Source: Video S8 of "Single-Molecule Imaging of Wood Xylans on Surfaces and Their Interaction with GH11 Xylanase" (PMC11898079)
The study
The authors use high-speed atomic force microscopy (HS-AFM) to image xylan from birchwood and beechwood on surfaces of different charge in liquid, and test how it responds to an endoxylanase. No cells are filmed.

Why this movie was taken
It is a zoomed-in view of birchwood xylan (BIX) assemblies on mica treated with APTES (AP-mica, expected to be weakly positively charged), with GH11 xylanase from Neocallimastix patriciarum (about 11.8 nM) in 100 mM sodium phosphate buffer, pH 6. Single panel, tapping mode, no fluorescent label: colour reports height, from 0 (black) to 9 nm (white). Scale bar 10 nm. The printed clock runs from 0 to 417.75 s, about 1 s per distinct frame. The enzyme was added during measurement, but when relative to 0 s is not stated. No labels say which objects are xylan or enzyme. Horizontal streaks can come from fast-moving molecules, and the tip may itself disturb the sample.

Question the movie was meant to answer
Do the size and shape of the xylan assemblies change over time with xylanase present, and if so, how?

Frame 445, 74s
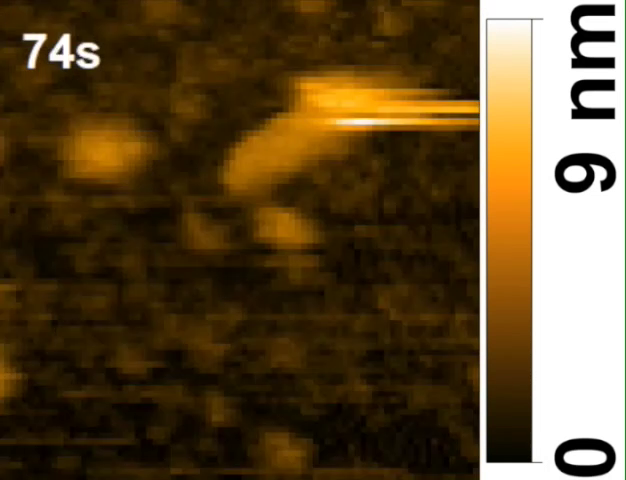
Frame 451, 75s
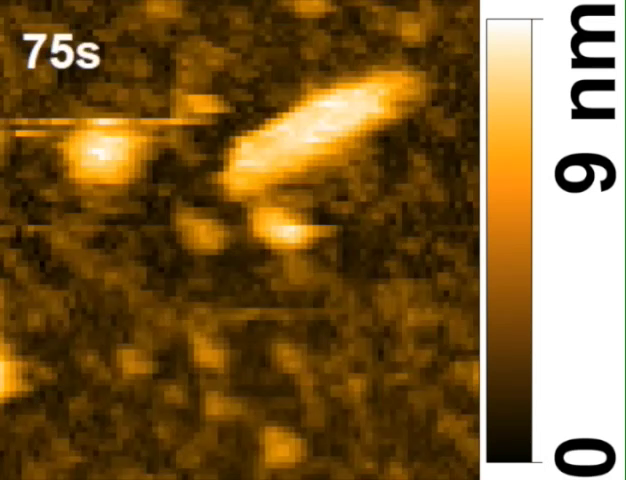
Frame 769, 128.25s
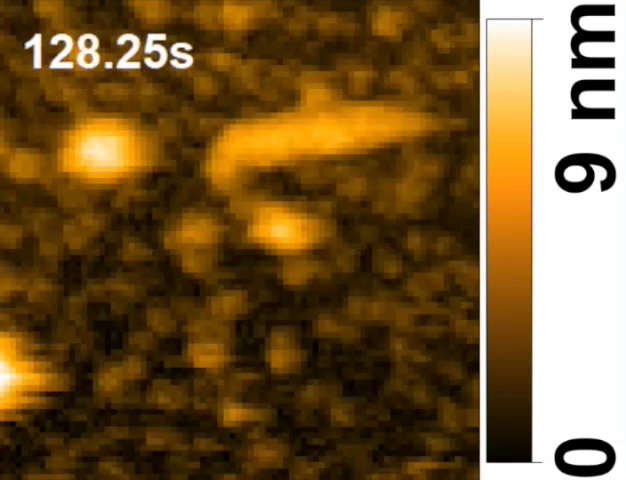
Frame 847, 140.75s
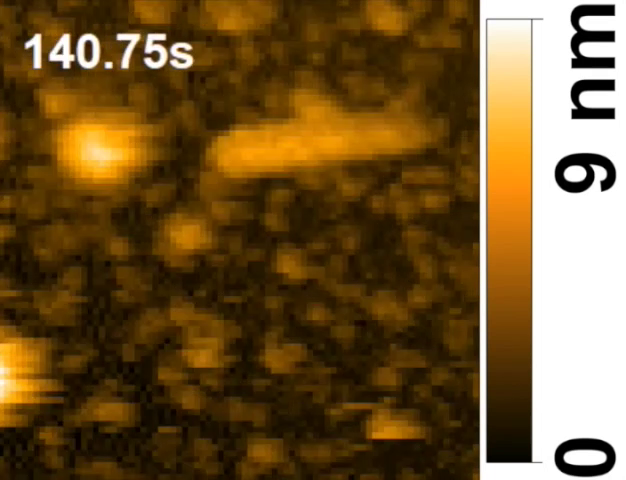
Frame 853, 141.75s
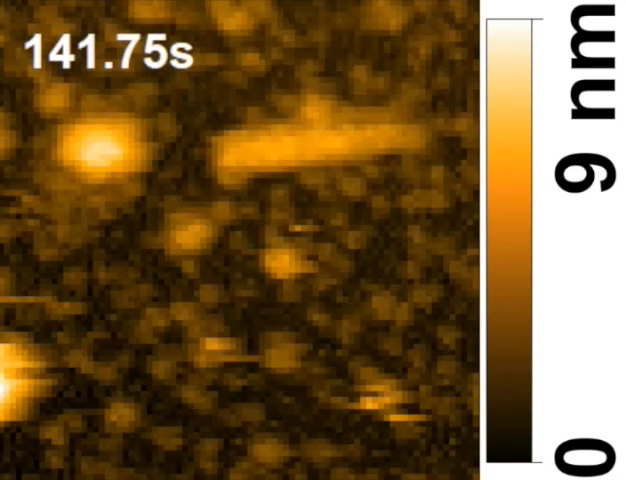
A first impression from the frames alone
Rod height may fall in steps linked to its swings. Seen: rod height is about equal to the core at 60-75 s, about two thirds of it from about 102 to 200 s, and just under half from about 270 s, with relatively flat stretches between. The first drop lies close to the abrupt swing at about 100 s. The second follows the period around 249-260 s when the flank sheds and recaptures a piece. Inference: the bundle may lose whole layers or sub-bundles, each loss also freeing surface contacts, instead of thinning chain by chain. A rod rolling onto a flatter face could also lower it, but it should then widen, whereas it narrows.

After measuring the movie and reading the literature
Xylan rod thins; swing-linked height steps not supported
A wood-xylan rod filmed with xylanase gets lower and thinner, but only one of its three clear swings comes with a drop in height and width, only one of two proposed steps comes with a swing, and the starting level is inflated by a changing reference particle and frame-by-frame colour scaling.

First, what counts against the claim. Only one of two proposed height drops comes with a swing, and only one of three clear swings comes with a height drop. This is one rod in one movie. The decisive tests, raw heights, tip and setpoint logs, and a long enzyme-free control on a fixed scale, cannot be run from these files.

The rod is a small bundle of birch xylan on a weakly positive surface, with xylanase present. The claim is that layers come off in steps, each also loosening the rod so that it swings.

The rod does get lower and narrower. Relative to the bright core beside it, height goes from about 0.97 at 60-70 s to 0.71 at 100-110 s and 0.45 after 270 s. But each frame is stretched to the top of the colour bar: the 75 s scan is near-white in the movie and mid-orange in the paper's Fig. 3a. The core is a poor ruler too. At 56-60 s a small neighbouring particle and the background grain rise against it as much as the rod does. The starting level "equal to the core" reflects a change in the core.

One event partly survives. At about 100 s the rod drops by about 0.10 relative to the neighbouring particle and narrows by about 1.3 nm, a measure that does not depend on colour scaling. A freely timed step lands at 100.0 s. Against this, the drop is not significant relative to the core, and a similar drop against the neighbour occurs at 74 s with no swing. Whether height falls before the swing is unresolved, because the neighbour falls against the core in the same three scans. Smaller swings at 200 and 292 s leave height unchanged, which weakens but does not exclude an orientation artefact.

The rule fails. At 265 s the angle is steady and the step is not unusual (17th of 158). Bigger changes at 168 and 180 s cancel. Angle steps do not predict height steps (r = -0.02). Two clean steps planted in matched noise beat smooth decay by about 122 BIC units; the real trace manages 4. Perfectly smooth decay is also mildly disfavoured, so uneven thinning is the fair description.

Seen: changes in ratio, width and angle. Untested: loss of material, freed contacts, and xylanase as the cause. The paper already shows this rod shrinking (Fig. 3a, Fig. S5) and describes stepwise breakdown in general, with a warning about the tip. Layered peeling is known for cellulose. What is new is a single coincidence.

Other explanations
(1) Loss of layers or sub-bundles frees the rod to swing. As a rule about 0.05; for the single 100 s event about 0.3. For: height/satellite and width fall there, and a flank bump is visible from about 97 s. Against: 1 of 2 drops, 1 of 3 swings; a similar height/satellite drop at 74 s without a swing; not significant against the core; order of drop and swing unresolved.
(2) Orientation artefact: turning toward the fast-scan axis could narrow or lower the image. About 0.25 for the 100 s event. For: width changes exactly with angle. Against: the 200 and 292 s swings give width ratios 1.00 and 0.93-0.95 and height ratios 0.97-1.01, but they are smaller turns (7-11 versus about 15 deg), so this is not excluded.
(3) Tip or feedback change. About 0.15. For: S9 width rebounds by about 40% with height/texture nearly flat; rod/core excursions reverse. Against at 100 s: satellite/core is 0.83 before and 0.81 after. Setpoint and tip records are not available.
(4) Change of the reference particles. About 0.2 for the apparent height part at 100 s: core and satellite disagree on its significance. It cannot explain the narrowing.
(5) Rolling onto a flatter face. About 0.05: it should widen, but narrows.

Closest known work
Nearest: PMC11898079 (opened, the source): same rod, reports shrinkage and, for assemblies in general, stepwise breakdown. Left as new: only the single coincidence at about 100 s of a swing with narrowing and a possible height drop. PMC4828794 (passages opened): real-time AFM of cellulose with CBH I, layers peeled region by region over hours; different substrate and enzyme; the passages read describe no swing-linked steps. PMC5815216 (passages opened): bacterial cellulose ribbon gets lower and wider as it splits under LPMO plus cellulase; here the rod narrows. PMC13010264 (passages opened): layer-by-layer ablation of cellulose by cellulases, followed by AFM height; different material. Five searches returned no other HS-AFM study of xylan degradation.

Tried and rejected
Needed but impossible: raw heights, tip and setpoint logs, a long fixed-scale enzyme-free control, and a satellite ruler for the second drop (it vanishes by 140 s).
Rejected: absolute heights from colour (per-frame scaling); the core as a fixed ruler (changes at 56-60 s); background grain as a ruler (core-normalised amplitude varies x0.76-1.48); the left-edge particle (cut by the frame edge); BIC without a noise model (favours ever more levels); my earlier reading that height fell before the swing (the satellite/core ratio fell in the same three scans). The automated swing list in a check misses the 200 s swing and adds short up-down spikes, so swings are counted from the angle trace in a check. The first simulation failed on missing values; in the rerun, planted two-step traces were detected in all 250 runs. Width after about 340 s is unreliable because neighbours merge with the rod mask.

